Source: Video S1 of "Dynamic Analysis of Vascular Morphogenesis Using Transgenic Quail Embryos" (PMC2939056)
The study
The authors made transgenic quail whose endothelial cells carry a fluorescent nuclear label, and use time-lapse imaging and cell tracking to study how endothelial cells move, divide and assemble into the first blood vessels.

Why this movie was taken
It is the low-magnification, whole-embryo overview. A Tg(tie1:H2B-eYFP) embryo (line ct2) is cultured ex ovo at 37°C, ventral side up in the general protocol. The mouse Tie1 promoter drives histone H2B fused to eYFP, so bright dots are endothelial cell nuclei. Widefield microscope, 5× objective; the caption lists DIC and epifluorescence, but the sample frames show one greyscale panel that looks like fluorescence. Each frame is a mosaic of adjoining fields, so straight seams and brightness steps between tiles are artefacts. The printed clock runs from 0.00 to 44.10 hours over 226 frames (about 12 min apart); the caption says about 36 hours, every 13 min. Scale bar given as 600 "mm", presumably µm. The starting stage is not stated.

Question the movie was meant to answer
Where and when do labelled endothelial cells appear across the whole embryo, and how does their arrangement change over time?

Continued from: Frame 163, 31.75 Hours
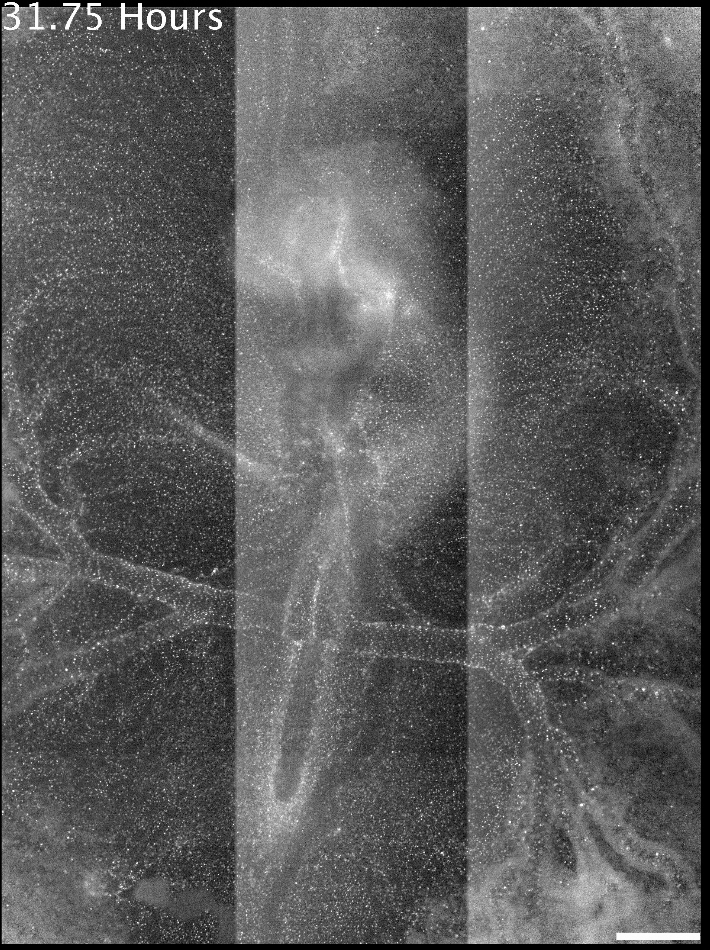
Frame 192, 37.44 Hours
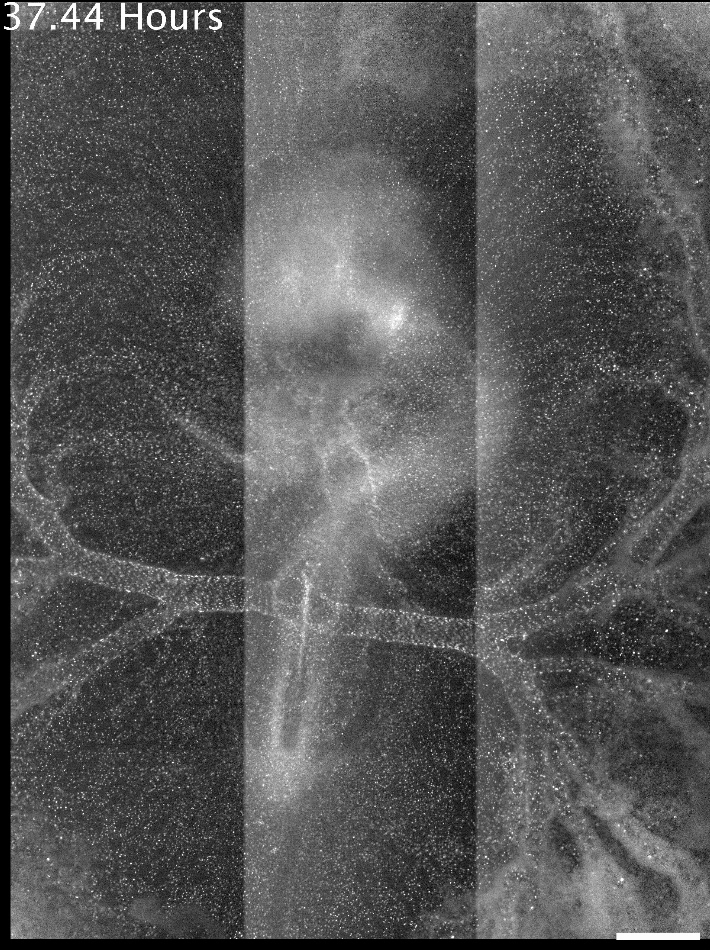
The embryo is joining its vitelline trunks across the axis while its aortae may be fusing. A midline line of nuclei lengthens tailward from roughly 0.5 to 0.75 mm as the dark midline behind it closes. In bird embryos, paired dorsal aortae fuse by meeting at the midline, so this strengthens the fusion reading, although body folding could also bring the rows together. The tail end also draws headward, consistent with folding.

The trunks stay about 0.2 mm wide, but nuclei now cover their faces between the bordering rows. Division or recruitment probably thickens the endothelial cover, though better focus could contribute, and in this line some circulating cells also carry the label (PMC3667859). A small oval of nuclei surrounds the axis where the trunks meet, perhaps the aortic junction.

On one flank, an arc of nuclei becomes clear by about 35 hours, linking the presumptive vitelline vein with the lateral network and making a mere tissue fold less likely. Point-lined strands near the foregut opening spread into a loop, perhaps cardiac inflow. The head's nuclear line blurs, probably as flexure carries it out of focus.

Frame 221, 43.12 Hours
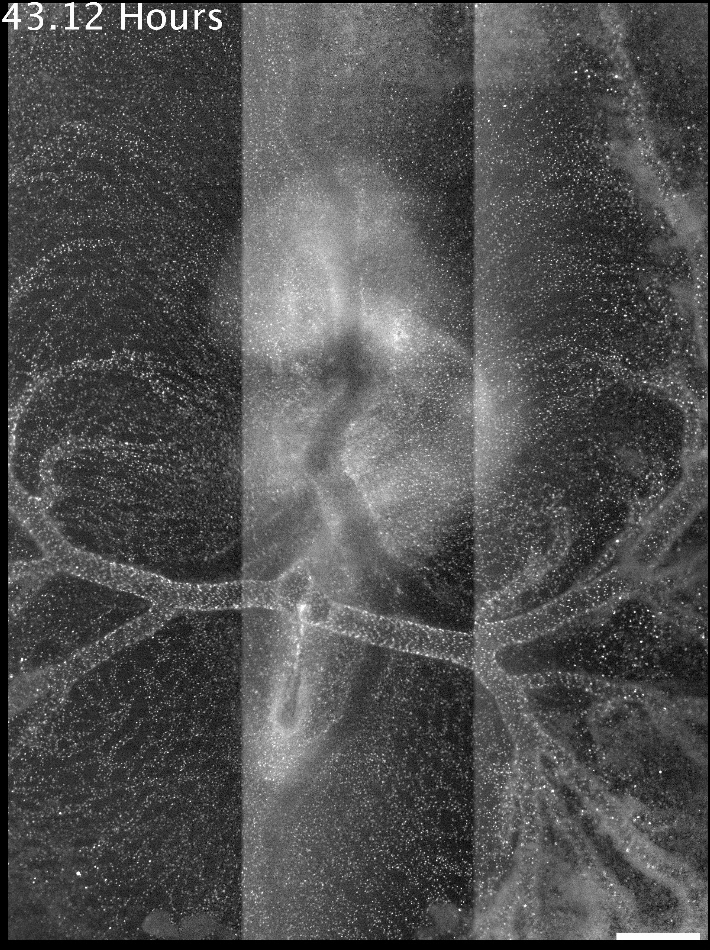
The embryo is still folding its body and refining its finer plexus, while the main vitelline trunks keep their routes. From about 41 hours, a dark, winding channel deepens tailward from beneath the head, and by the end it meets two broad diverging bands near the foregut opening. These may be blood-darkened vitelline veins entering the cardiac inflow, or a shadowed body fold; neither beating nor flow can be judged.

The oval where the trunks meet the axis resolves into two rounded profiles beside the midline, probably vessels turning dorsally toward the aorta. The tail end moves another 200 µm or so toward this junction, consistent with continued folding.

The strand I called a vitelline vein fades by about 40 hours, so that identification is weaker, although defocus could hide it. The arc near it instead thickens into a hairpin-shaped band continuous with a lateral branch of the trunk network, with a second, smaller hairpin nested inside, so these arcs are more likely side branches of the trunk than veins. Elsewhere in the area pellucida, nuclei resolve into fine curved rows and loops, some around small dark gaps, probably a capillary plexus.

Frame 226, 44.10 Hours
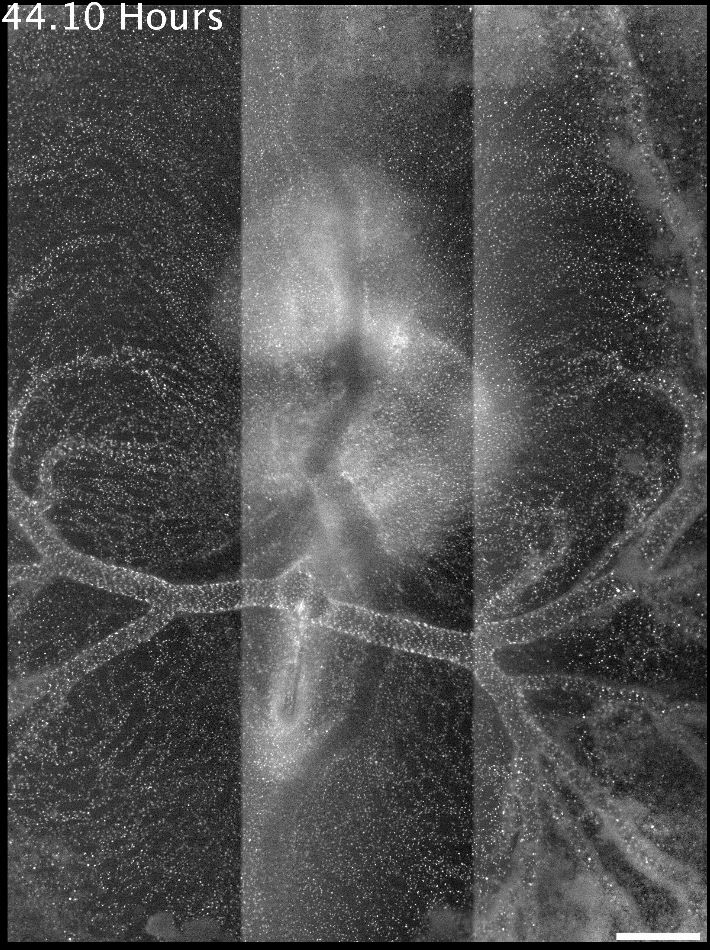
The embryo holds its large-vessel layout over this last hour, and the clearest change is still in its folding tail. The looped tail end moves about another 50-100 µm toward the trunk junction, and the dark slit between its rows of nuclei narrows slightly. Continued folding and midline convergence probably contribute; aortic fusion itself remains unresolved.

The two trunks keep their course, width and dense nuclear cover, with the paired rounded profiles still at the axis. Because they arise there from the presumptive aortae, they are best read as vitelline arteries. Their stability suggests that these routes are established, probably by sustained flow, though only nuclei are seen.

Curved rows of nuclei persist on both sides of the trunks, supporting the capillary plexus reading. The dark channel beneath the head also keeps its winding course, favouring a lasting structure, although vein and body fold remain indistinguishable. Endothelium thus progressed from scattered nuclei to cords, then to a few trunks amid finer plexus.

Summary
Endothelial cells build this circulation by forming a diffuse population, assembling it into cords and remodelling the cords into a hierarchy. During the first 4.5 hours the embryo's body forms and its area pellucida widens; a few convincing H2B-eYFP nuclei emerge in the mid-trunk from about 3.5-4.5 hours. They accumulate steadily there, and from 7-8 hours in the posterior area pellucida. From 8 hours, strings of them flank the midline and lengthen tailward, probably as the paired dorsal aortae. Between 11.5 and 14.7 hours, lateral tracts link these strands to cords in the area opaca, while nuclei go on increasing around them. The tracts converge by about 20 hours, and by 24-32 hours paired rows of nuclei border broad, branching channels, best read as vitelline arteries. Small islands and side cords are lost, consistent with fusion and pruning, probably shaped by flow. By about 26 hours a midline line of nuclei marks where the aortae probably begin to abut, and it lengthens tailward. From 32 to 44 hours, the head and tail fold, nuclei cover the trunks densely, lateral branches form hairpin arcs and fine curved rows become clear as a probable capillary plexus. Known angioblast migration, VEGF signalling and haemodynamic force could drive these steps; none is measured here.

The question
The movie answers this partly: arrangement clearly, first appearance less so. Almost no convincing nuclei show in the interior at 0.00 hours and only a few in the mid-trunk at 4.31 hours; at 10.19 hours they are widespread on both flanks and in the head. On the flank with the clearer background, the mid-trunk fills two to three hours before the posterior area pellucida. The 14.70-hour frame shows axial strands joined to lateral tracts, 31.75 hours shows wide branching channels, and 44.10 hours shows dense trunks amid finer plexus. The order is therefore scattered nuclei, cords, then large vessels, with scattered nuclei persisting between the vessels throughout. Reporter delay, focus, autofluorescence and the enlarged field blur exactly where and when cells commit, particularly in the area opaca. Local commitment, migration and division cannot be separated at this magnification. Absolute times depend on the printed clock, which disagrees with the caption.

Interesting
First, the area pellucida's fine rows of nuclei form nested arcs beside the trunks by 44.10 hours, the largest continuous with lateral trunk branches. They could be vessels aligned by flow or by tissue tension. I am fairly confident of the alignment, but not of its cause. Perfused lectin would reveal lumens, and stopping the heartbeat would test flow.

Second, the two vitelline trunks branch differently on the two sides although both join the axis at one level. Local flow or variable starting plexus could explain this, or left-right patterning. The difference is clear, but one embryo cannot show that it is consistent. Comparing many embryos, with one artery obstructed in some, would help.

Third, the dark axial zone narrows from about 20 hours onward while a single midline line of nuclei, sharp by 26 hours ahead of the trunks, lengthens tailward from about 0.5 mm at 31.75 hours to 0.75 mm at 37.44 hours. The aortae may be fusing front to back as midline BMP antagonism declines. I am unsure, since folding could look similar. Confocal sections would show fusion, and sustained Chordin or Noggin would test the mechanism.

